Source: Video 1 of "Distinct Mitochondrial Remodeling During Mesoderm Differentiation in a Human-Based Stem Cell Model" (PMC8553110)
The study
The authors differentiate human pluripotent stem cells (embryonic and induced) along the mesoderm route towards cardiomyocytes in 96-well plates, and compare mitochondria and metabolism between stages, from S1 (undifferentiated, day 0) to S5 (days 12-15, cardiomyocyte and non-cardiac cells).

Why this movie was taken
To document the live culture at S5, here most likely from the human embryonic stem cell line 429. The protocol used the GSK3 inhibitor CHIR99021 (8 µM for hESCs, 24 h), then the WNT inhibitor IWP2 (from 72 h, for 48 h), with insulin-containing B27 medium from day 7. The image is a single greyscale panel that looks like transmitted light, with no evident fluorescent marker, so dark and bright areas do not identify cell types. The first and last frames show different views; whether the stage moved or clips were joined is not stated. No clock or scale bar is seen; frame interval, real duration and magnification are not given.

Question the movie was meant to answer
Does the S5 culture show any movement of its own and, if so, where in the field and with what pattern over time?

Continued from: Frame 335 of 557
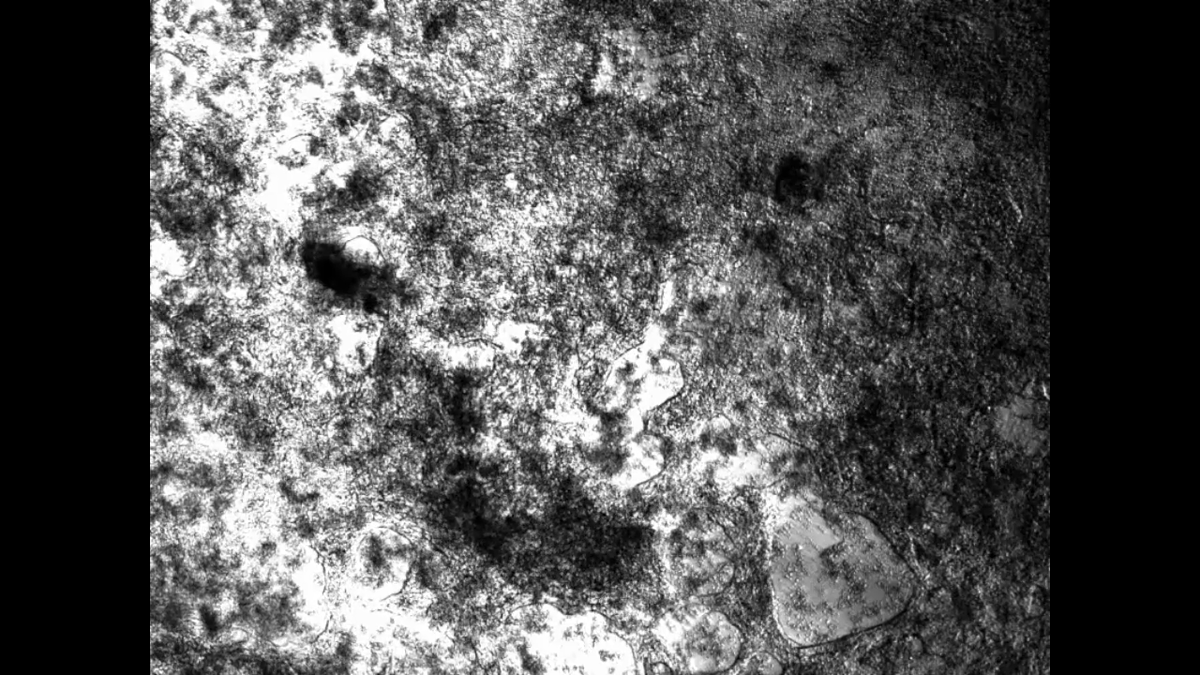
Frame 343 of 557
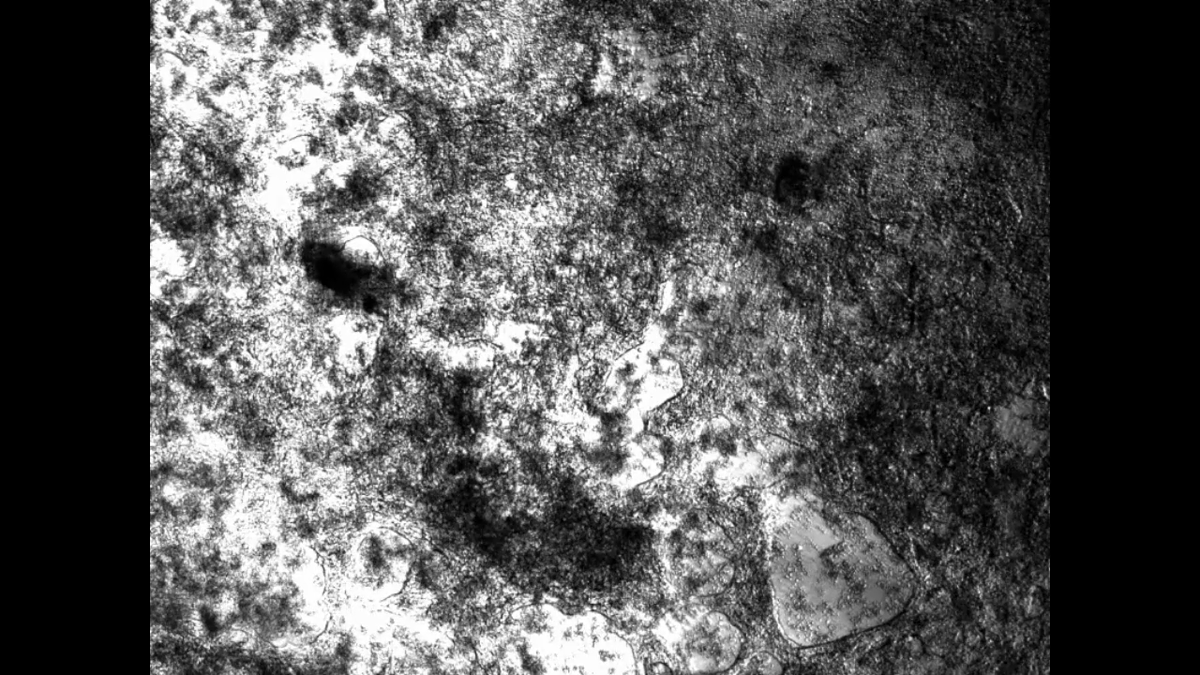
The second culture is relaxing through these eight frames rather than resting. The pull at frame 333 has passed its peak, and the tissue near the round clear area below the dense clump is still sliding back, by about 0.1% of the field's width at frame 339. The tissue beyond the elongated clump holds close to its displaced position, and the wall-side tissue stays still. Faint changes of grain around the clump have no direction and add nothing.

The camera image is renewed only about every four frames, so these eight frames contain essentially one new moment of the tissue. They cannot hold a whole beat. Slow return after a quick pull suggests that cells are clearing calcium and that stretched neighbours are restoring the layer, but this short stretch does not show which cells are cardiac.

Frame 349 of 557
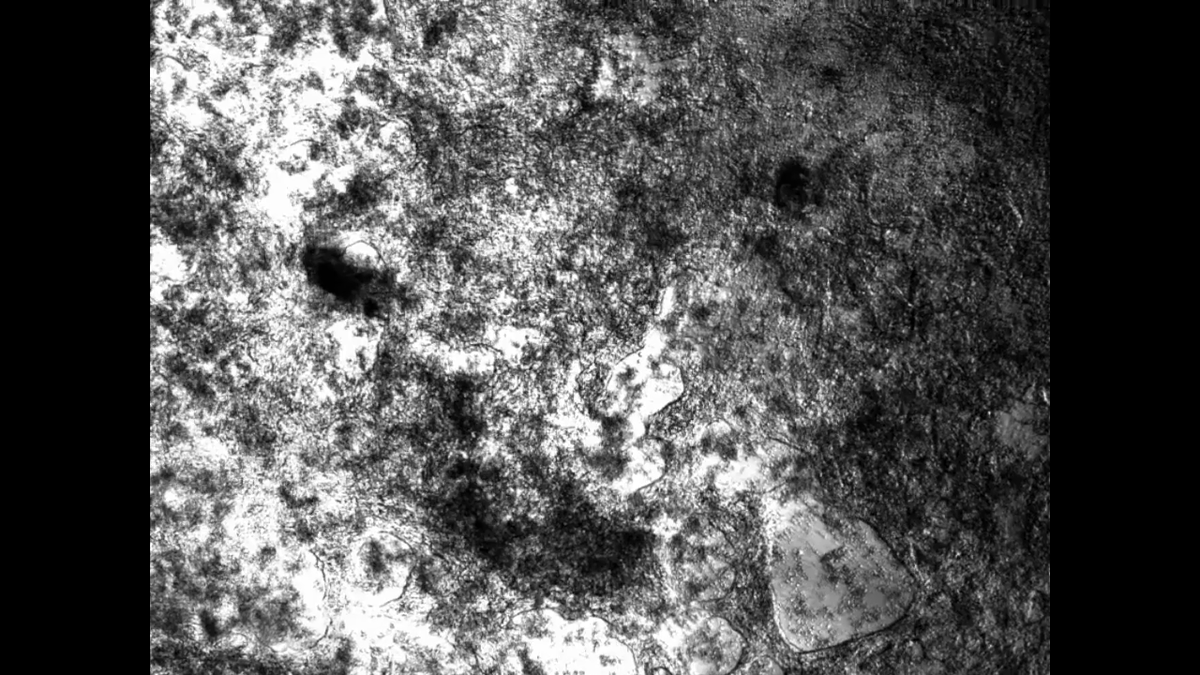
The second culture continues to relax while the stage nudges the whole view. The elongated dense clump, the smaller clump, the triangular area and the quiet tissue by the wall all move together in two steps, at frames 344 and 348, so that displacement is not a contraction. It does not reverse because nothing elastic produced it.

Once this shared shift is allowed for, a smaller local movement remains: the tissue beyond the elongated clump slides the rest of the way back toward its position before the pull at frame 333. That late return fits cardiomyocytes clearing calcium and stretched neighbours springing back. The slight flattening of the round clear area at the clump's margin is at the limit of what can be followed during the nudge, so I would not assign it to a pull.

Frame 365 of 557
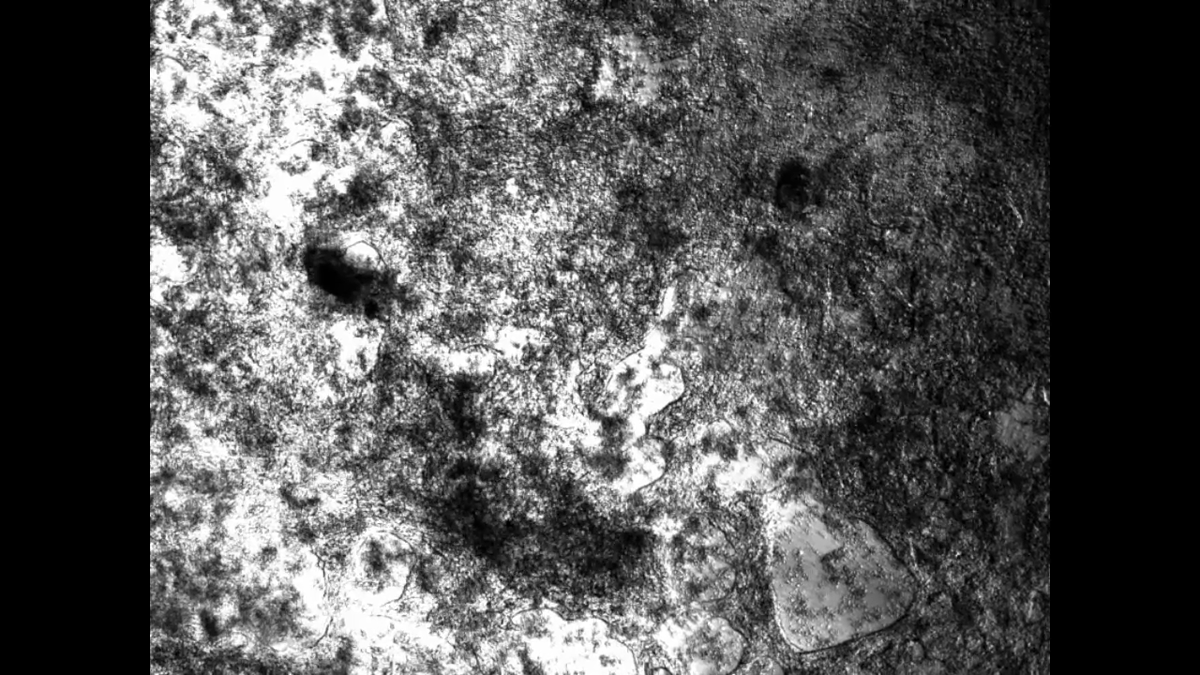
The second culture shortens again in this interval, in the region around the broad dark mass. At frames 352–356 the round clear area near the mass shifts by about 0.2% of the field's width, and the dark tissue beside it moves the same way; both remain displaced at frame 365. The same places were displaced at about frames 283–293 and 322–329, so this is the next turn of a cycle of roughly 37 frames.

The displacement shared by the whole field at frame 349 does not reverse, which fits a stage nudge. The elongated dense clump and the wall-side tissue stay close to their new positions, so the pull near the dark mass does not reach them strongly. Cardiomyocytes near the mass are probably in contraction while other parts of the layer are between beats. Fine lines and a small ring of cells near the dark strand also become crisper around frame 357 without changing position, which focus or compression explains better than shortening.

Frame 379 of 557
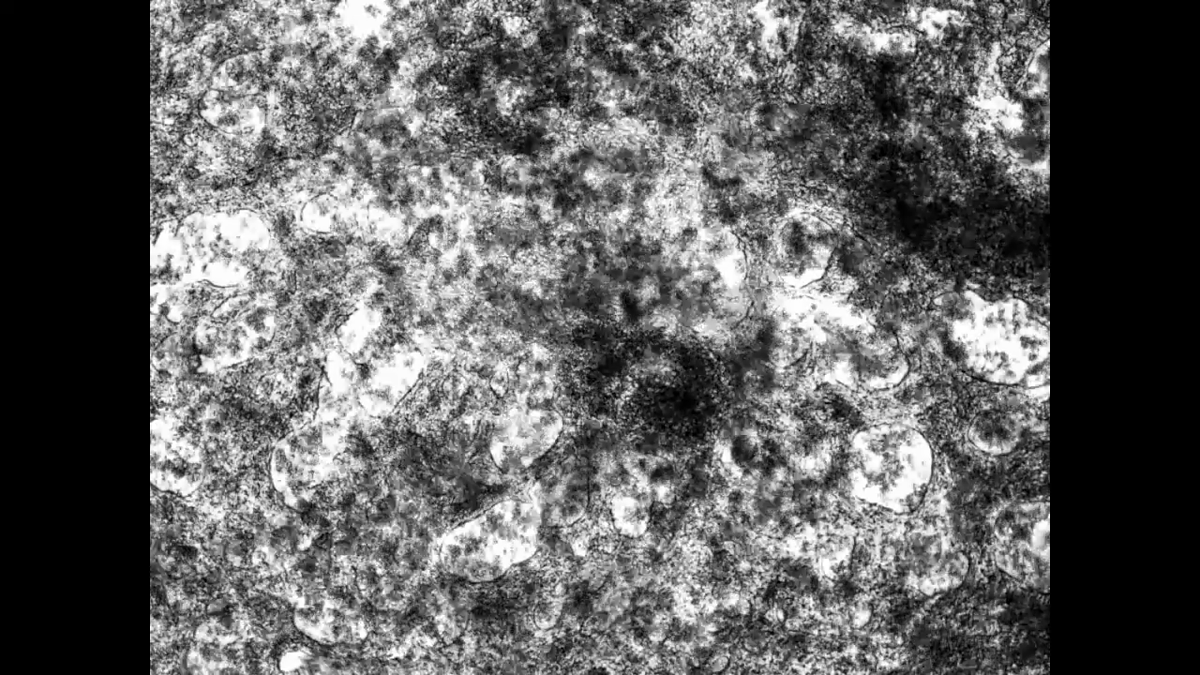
The second culture is now seen farther from its wall, and the tissue is already moving once the stage stops. The broad dark mass remains in the corner of the new field, so this is the same well. From frame 370 to 379 the cells beside the mottled clear areas farthest from the dark mass slide slowly back, while the streaked tissue next to them moves by about 0.2% of the field's width along another line. Other regions shift less or in other directions, so this is not simply leftover stage motion. With only two or three fresh camera images it is a fragment of a cycle, probably the relaxing part in one region and a pull in another. The later dimming covers the whole field, fitting camera adaptation better than thickening cells.

The tissue here contains many more rounded, sharply bordered thin areas between piled-up cells. Some have nearly straight edges, with fine strands running between neighbours. Those edges may be held taut by steady actomyosin tension in cardiomyocytes or fibroblast-like cells, which is not the same as beating.

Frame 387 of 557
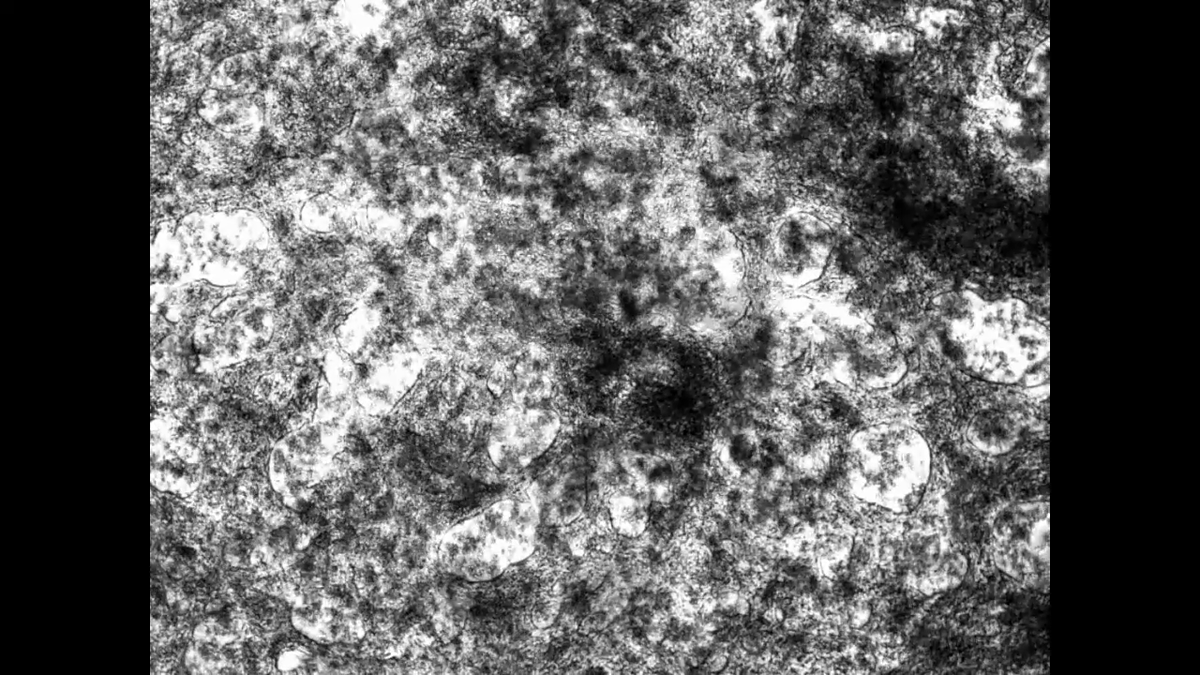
The second culture shows a real, locally varied pull in this interval. At frame 384 the streaked tissue beside the mottled clear areas is displaced by about 0.3% of the field's width within one camera refresh, the tissue toward the lower corner on the same side moves by about half as much, and other regions move along different lines. The small step of the oval's outer border at frames 383–384 belongs to the same moment.

The fine texture also sharpens at that frame because a new camera image arrives, but sharper texture cannot push neighbouring regions in different directions. Cardiomyocyte shortening is the likely cause: calcium rises, myosin engages, and the pull is passed through junctions and matrix to tissue that may not contract itself. The displacement has not reversed by frame 387, so the recoil still has to be seen.

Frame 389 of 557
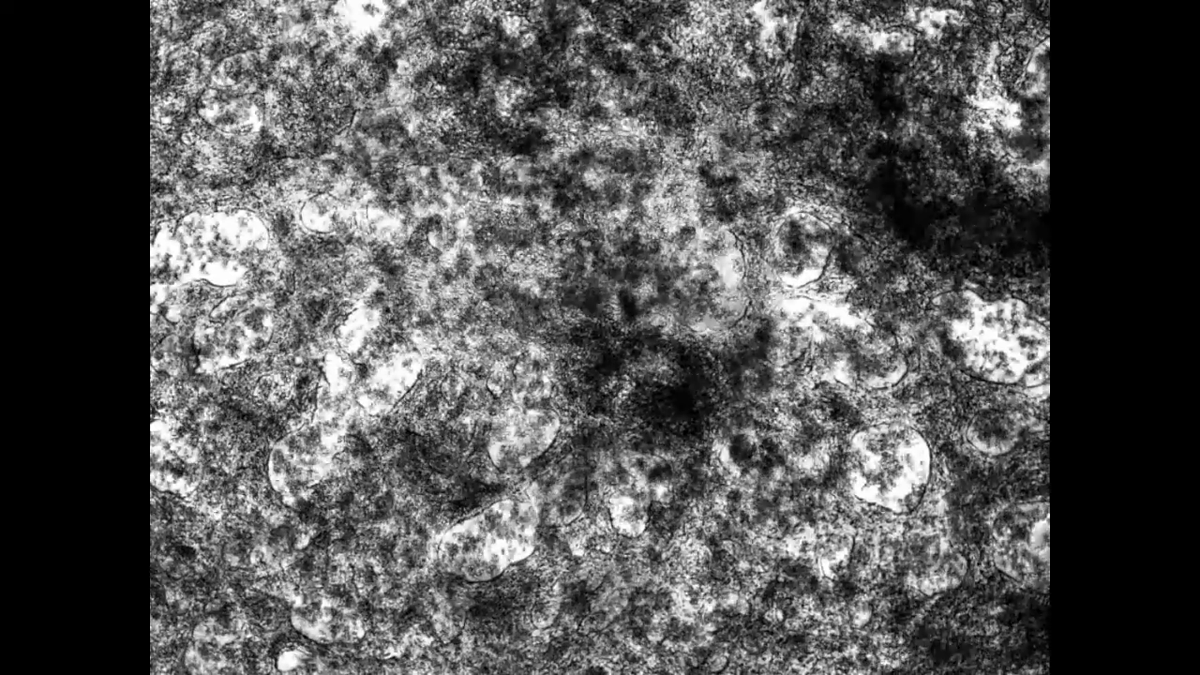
The second culture holds its displaced position over these two frames, which contain one fresh camera image. Much of the layer dims together in a single step, most visibly in the clear crescent above the ring-like dense patch, and fine texture is lost in the thick, dark tissue nearby. A shared dimming without matching displacement fits a camera adjustment better than contraction.

The tissue itself moves very little: the streaked region pulled at frame 384 stays where it was, and other regions shift by less than about 0.1% of the field's width. That may be a brief hold at the end of a pull, since cells stay shortened until calcium falls, or slow movement too small to follow between two images. Two frames cannot show a relaxation or a new beat.

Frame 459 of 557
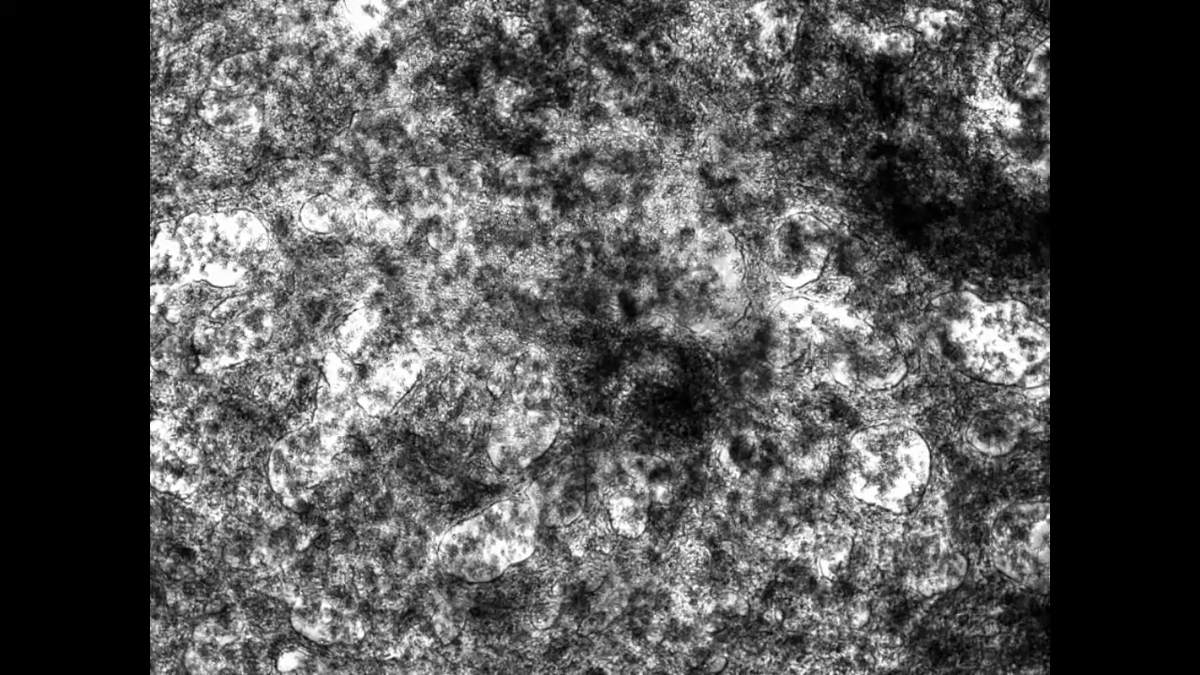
The second culture beats rhythmically in this settled stretch. Cells beside the mottled clear areas, on the side away from the broad dark mass, are pulled by about 0.4% of the field's width within one camera refresh at frame 397 and again at frame 434. Each time they slide back over about 15–20 frames. Tissue below the specked round clear area moves at the same frames. The streaked tissue swings with the same interval but at a different phase, the ring-like dense patch and the narrow bridge below the oval move about 8–12 frames later, and the bridge reaches its extremes near frames 409 and 446.

A quick pull with slower recoil, repeated after 37 frames, is what cardiomyocyte twitches should produce as calcium is released and then pumped away. The field as a whole barely shifts, and the regions move in different directions, so stage motion and compression cannot explain it. The fixed delays suggest that the regions are linked, probably by gap junctions, by passive pulling or both. The bridges transmit movement rather than simply holding still, while the specked round clear area moves least.

If playback is at ordinary video rate, a guess, 37 frames would be about 1.2 s, within the wide range of 12–66 beats per minute reported for single human cardiomyocytes (PMC3984432).

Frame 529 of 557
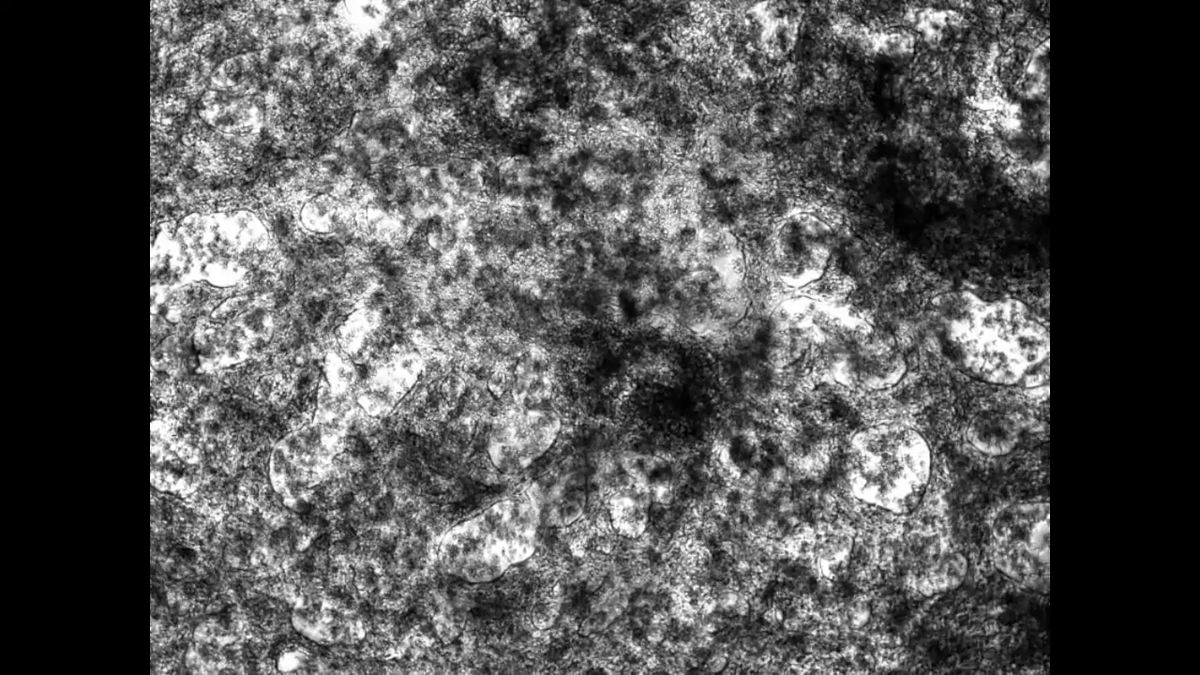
The second culture keeps beating with a steady rhythm. Cells beside the mottled clear areas are pulled again at frames 469–473 and at frame 507, so the beat recurs about 36–37 frames after the one at frame 434, and each pull relaxes within roughly 15–20 frames. The narrow bridge below the oval follows at about frames 483 and 520, the same delay of 12–13 frames as before, and the tissue below the specked round clear area again moves with the first region.

The order of movement repeats from beat to beat, so the regions are not beating at random. Electrical spread through gap junctions, mechanical pulling, or both may fix that order. In another human embryonic stem cell-derived monolayer, excitation travelled at about 35 mm/s on day 18 (PMC5339708), which should cross a microscope field in well under a tenth of a second. If playback is near ordinary video rate, the delays here are much longer, so weak coupling, slow propagation or late passive movement is probable. The movie shows shortening but not calcium or voltage, so it cannot choose between them.

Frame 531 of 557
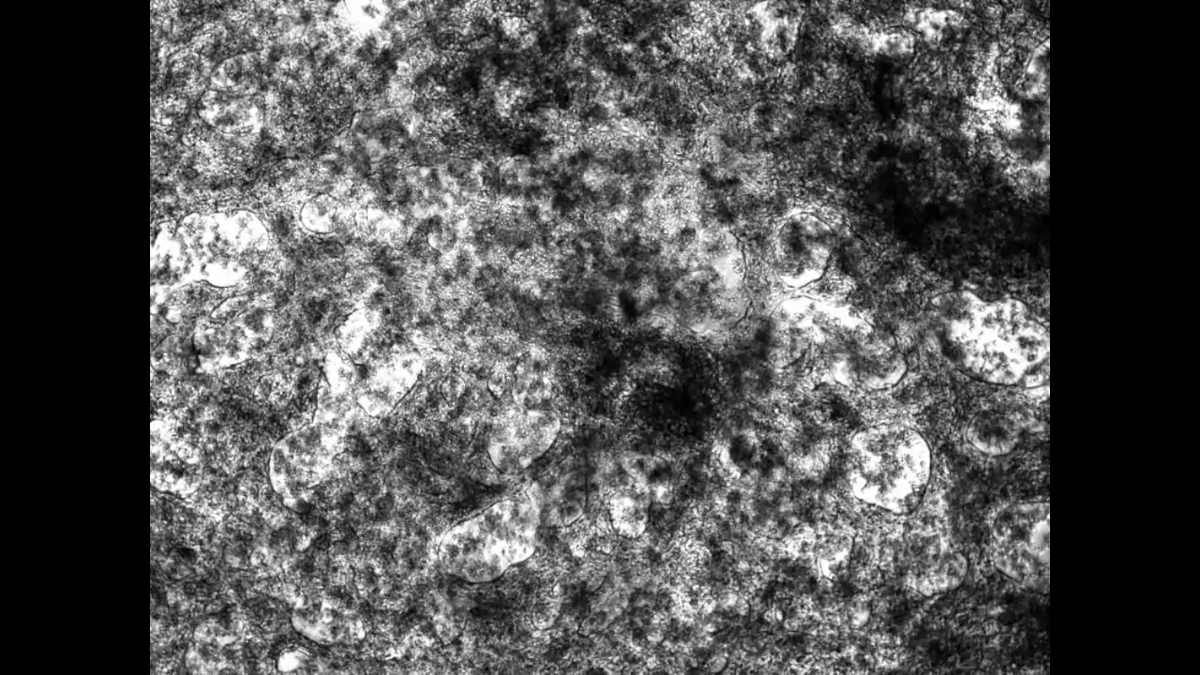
The second culture does not visibly change over these three frames, because they show one and the same camera image, apart from slight changes of grain. They therefore add no new moment of the beat. The small round clear area, the angular pair below it and the fine strand between that pair hold the positions they had after the movement around frame 527, in the interval between the pulls of the region beside the mottled clear areas.

Nothing about cell type or quiescence follows from such a short stretch. Cardiomyocytes that have just relaxed would look like this until the next depolarisation.

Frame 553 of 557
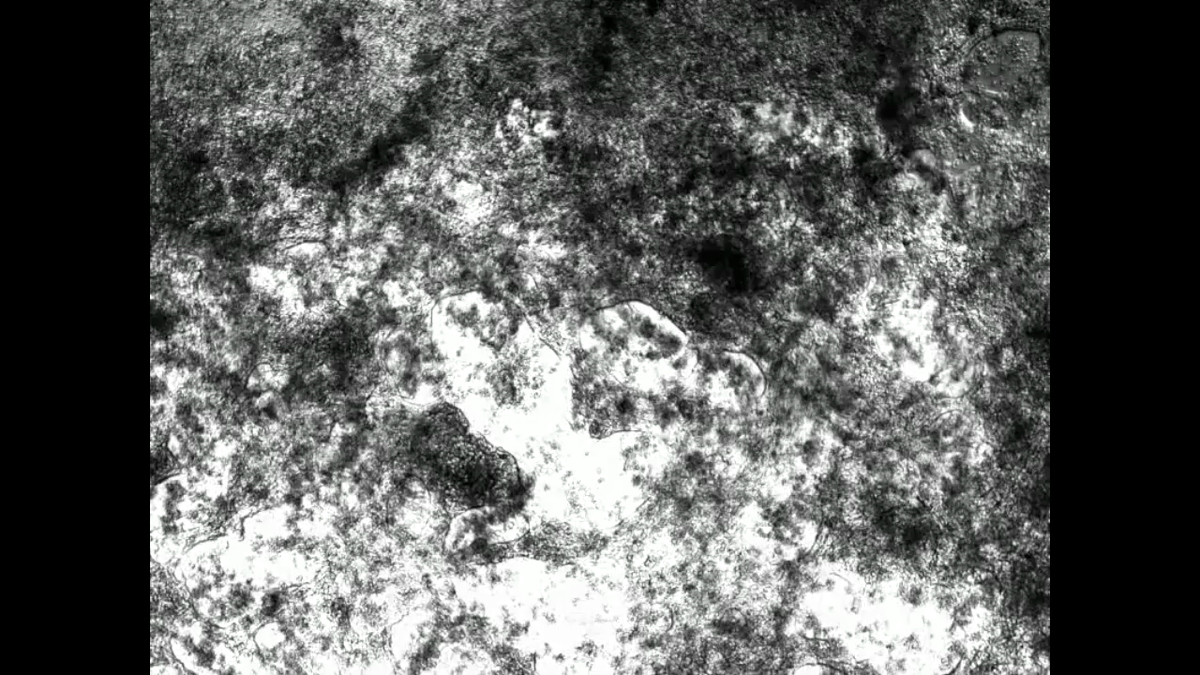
The second culture leaves the view partway through its rhythm. After the pull at frame 507 the next one would be due at about frame 543, but the stage nudges the view at frame 532 and then moves across the plastic wall, so that beat could not be seen. The tissue now in view appears to belong to a third well, though a return to an earlier well cannot be excluded. If it is a separate well, its cells share no gap junctions with the others and would need their own pacemaker activity.

This layer combines thick, finely grained tissue with a large, branched thin area. A compact, sharply bordered mass of cells lies beside that area, probably an aggregate or a sheet edge drawn together by cell adhesion and steady actomyosin tension. The thin area looks almost blank, but overexposure could hide flat cells.

As the view slides in, a small dense clump and the arched border near it shift together, so stage motion explains their displacement. Any contraction here remains untested.

